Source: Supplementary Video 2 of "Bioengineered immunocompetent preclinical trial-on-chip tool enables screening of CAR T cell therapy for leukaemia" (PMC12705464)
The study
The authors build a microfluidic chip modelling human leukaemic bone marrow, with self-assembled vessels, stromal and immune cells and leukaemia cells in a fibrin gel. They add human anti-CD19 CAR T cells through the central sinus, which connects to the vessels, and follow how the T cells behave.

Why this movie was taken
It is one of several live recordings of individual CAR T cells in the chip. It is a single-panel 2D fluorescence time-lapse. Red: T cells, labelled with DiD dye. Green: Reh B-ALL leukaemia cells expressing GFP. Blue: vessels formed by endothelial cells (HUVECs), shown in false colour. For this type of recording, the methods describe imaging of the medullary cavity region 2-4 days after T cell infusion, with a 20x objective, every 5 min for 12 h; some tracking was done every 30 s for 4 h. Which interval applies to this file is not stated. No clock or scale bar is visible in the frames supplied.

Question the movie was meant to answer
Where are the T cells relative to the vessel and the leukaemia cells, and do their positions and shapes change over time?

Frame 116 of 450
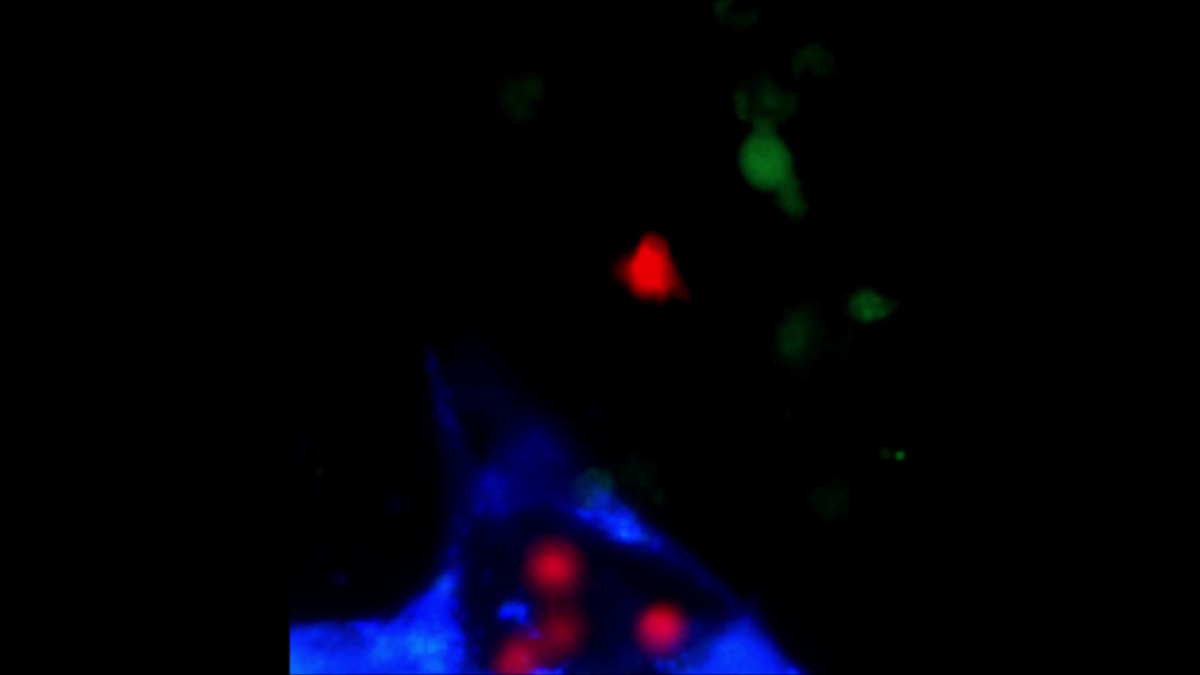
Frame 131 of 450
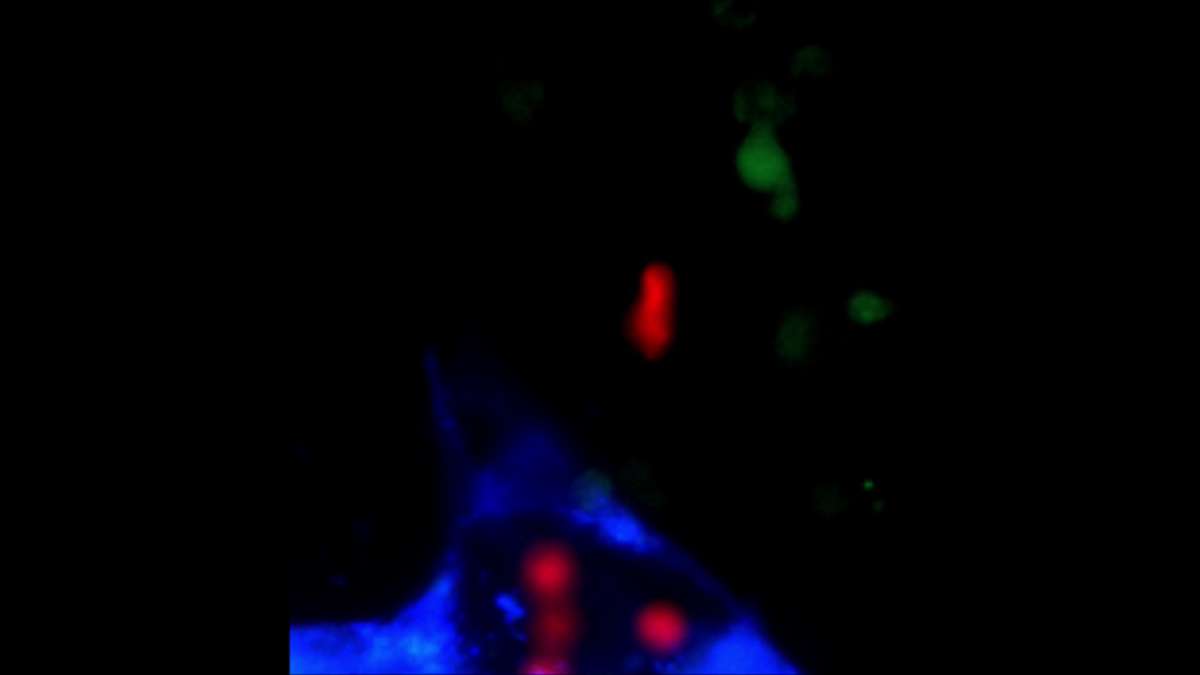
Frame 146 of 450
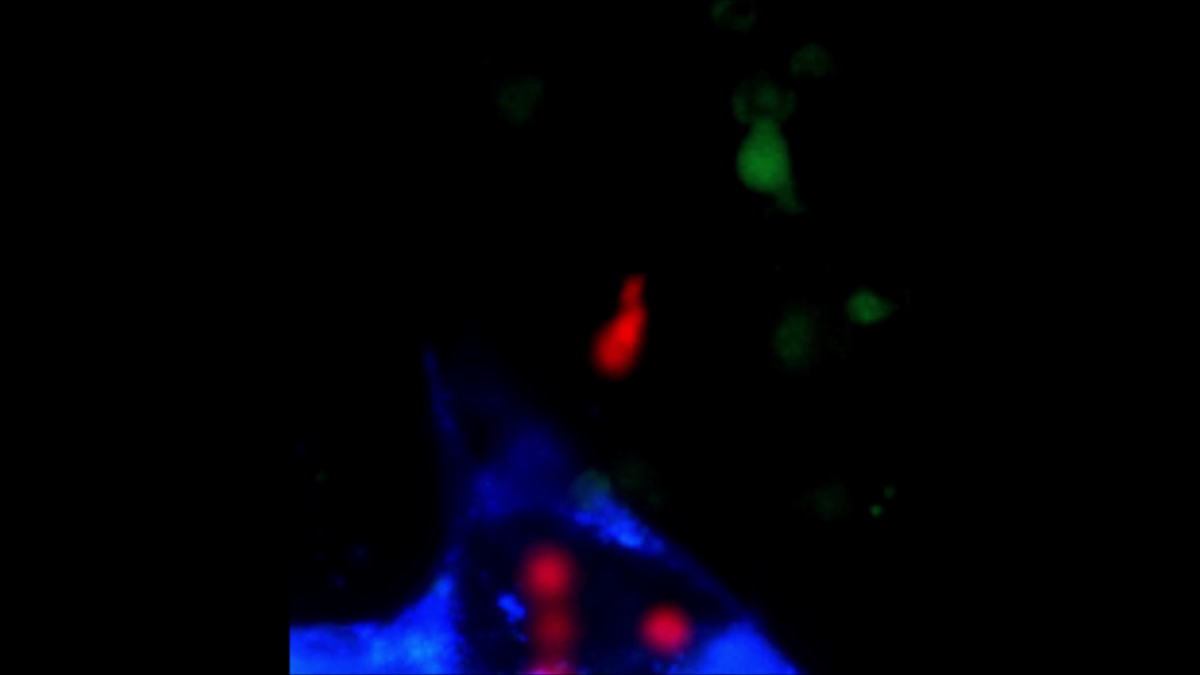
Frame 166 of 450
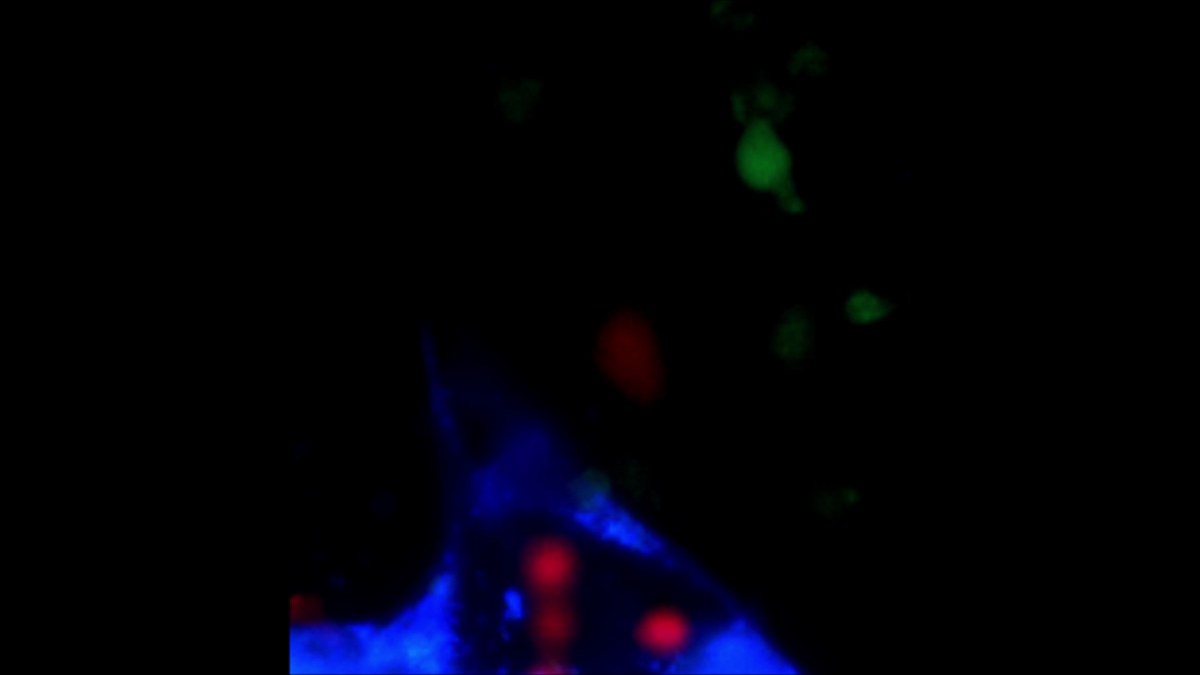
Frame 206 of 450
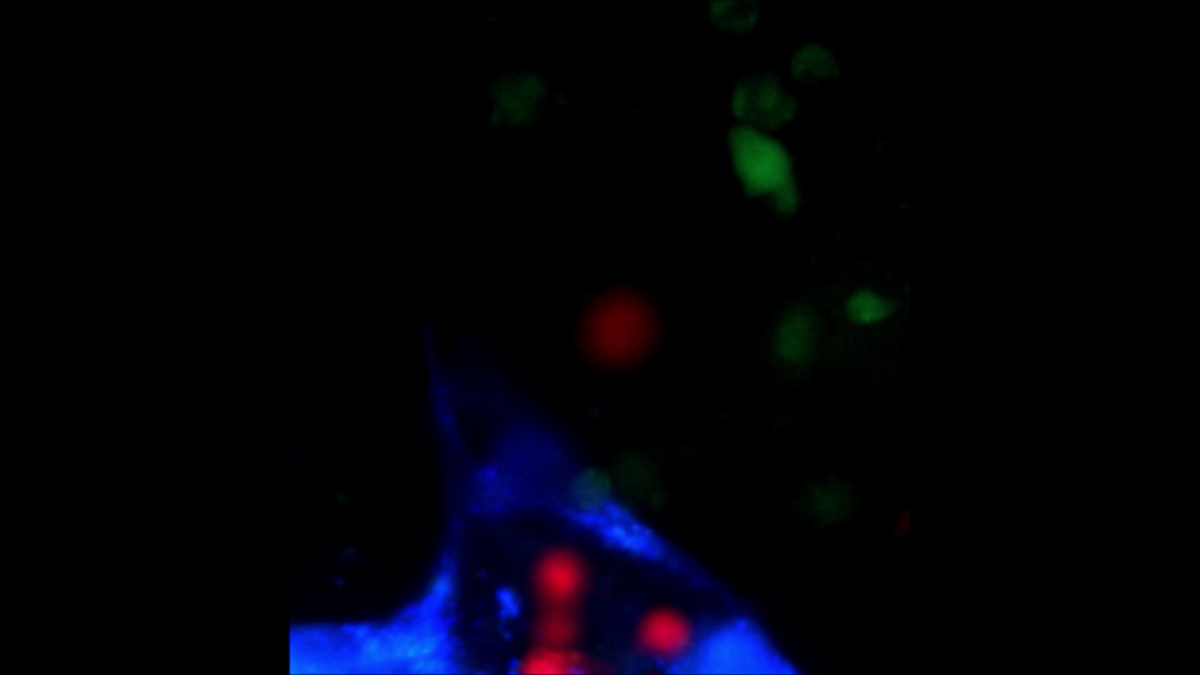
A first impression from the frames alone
Small, sharp GFP particles move through the gel, at first as a pair, and visit a dim Reh cell. Seen: GFP-positive dots much smaller than a cell appear at about frame 115. Two stay close together over several images (about 128-153) while shifting position, and similar dots later lie over or beside the dim Reh cell nearest there (179, 306) and elsewhere in the same region to the end. They are as sharp as or sharper than the dim Reh cells. The notes do not mention them. Known: the chip contains unlabelled stromal and immune cells, and leukaemia cells can shed vesicles or fragments. Inference: paired dots that travel together may be GFP debris inside an unlabelled motile phagocyte, a hidden trace of leukaemia cell death or vesicle uptake. Free vesicles in fibrin, or autofluorescent granules of a wandering cell, are alternatives.

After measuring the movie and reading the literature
Tiny green specks wander near leukaemia cells
In two of three comparable movies, tiny green specks, probably bits shed by leukaemia cells, wander beside dim leukaemia cells with no lasting direction; this fits loose debris better than cargo in an unseen scavenger cell, but no test here can settle which.

The missing tests come first: this file has no brightfield, phagocyte label, death marker or GFP-free control. What the green specks are, and whether a cell carries them, is untested.

That they exist is secure. The movie holds 90 distinct images. A strict fit finds a compact green spot about 1.2 um wide in 27 of them in the gel at right. A looser filter fires in 46 there but in one and none in two other regions. Sixteen bright specks tested have almost no red, so they are not pieces of the dyed T cell. One speck reaches the dim leukaemia cell and vanishes, but an unvisited dim cell brightens just as much afterwards, so uptake is unsupported.

The first reader's idea rests on a single pair, seen in 9 of 10 images with spacing from 14 to 46 pixels, about 2 to 7 um. Freely diffusing particles would stay that close in only 0.4% of simulations and match the pair's step correlation in 4.4%. In tight pockets the correlation is ordinary (10-13%), but such a pocket is assumed, not seen. A carrier cell thus remains possible, at about 22%.

The motion leans towards loose debris. At about 30 s per image, inferred from the published panels, fitted specks step 4.2 um with no detectable memory of direction (cosine -0.04 +/- 0.16, 17 turns). The T cell in the same movie scores +0.51 +/- 0.09. That control shows T-cell crawling can be detected; it does not show what phagocyte cargo would look like. Some results count against me: the mean-square displacement exponent is 0.60 at short lags and 1.19 at long ones, large and small specks in Video 3 step equally far, and manual linking can itself erase persistence.

Video 3 repeats the behaviour beside a dim, irregular leukaemia cell (19 steps, about 4 um each). Video 1 has no comparable jumping speck. So it occurs in two of three comparable movies.

The paper passages and the two figures that show these experiments do not mention the specks. Dying blood cells are known to release bodies of 1-5 um, and B-ALL lines release and take up vesicles. What is left as new is only their visibility in this chip. I put loose leukaemia debris at about 60%: an ordinary by-product and a modest result.

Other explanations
1) Debris in an unlabelled motile phagocyte, about 22%. For: one pair stays within 2-7 um for 9 of 10 images; step correlation 0.52; macrophages are present in the chip. Correlation against nulls: P=0.044 free, 0.059 in a 60 px cage, 0.10 in 40 px, 0.13 in 30 px, so it is unusual under wide cages and ordinary only under tight ones. Against: spacing varies threefold; no persistence. The T cell shows that the test detects T-cell crawling; no phagocyte with known cargo was available as a control, and jiggle inside a carrier could hide persistence. Seven step pairs: weak test.
2) Autofluorescent or contaminating particles, about 15%. No GFP-free control; display colour cannot tell.
3) Stage, camera or compression artefact, about 2%. Against: control regions 1/90 and 0/90, static neighbours, compact spots recurring in successive images.
Side question, uptake by the dim cell: no support. It brightened from 6.5 to 15.3 after the dot was lost, but an unvisited dim cell rose from 10.7 to 19.6.

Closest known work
Nearest opened: PMC4490561 (passages): time-lapse of dying monocytes releasing 1-4 um apoptotic bodies; T lymphocytes give 1-5 um bodies. Same: size, blood-cell debris. Differs: no B-ALL, no gel, no motion analysis.
PMC11239915 (passages): B-ALL lines release 30-750 nm vesicles and take up each other's; cites Johnson 2017 on large B-ALL vesicles (not opened). Differs: isolated, smaller, not followed live.
Abstract only: PMC10563152 (apoptotic bodies in time-lapse cell-interaction assays), PMC9005650 (fluorescent ALL vesicles and mouse progenitors).
Left as new: only that such particles can be seen and roughly tracked in this chip, in 2 of 3 comparable movies. The search was limited.

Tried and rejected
Fixed-spacing pair: spacing 14-46 px. Persistent motion: not detected. Uptake by the dim cell: equal brightening in an unvisited cell. Stage drift: static cell rms 0.3 um. Withdrawn from my first report: 'sub-diffusive' as a finding (exponent depends on lag range and one doubtful segment), and 'the same step size' in Video 3 in um, which had used this movie's scale. A check returned no output and was rerun as a check.

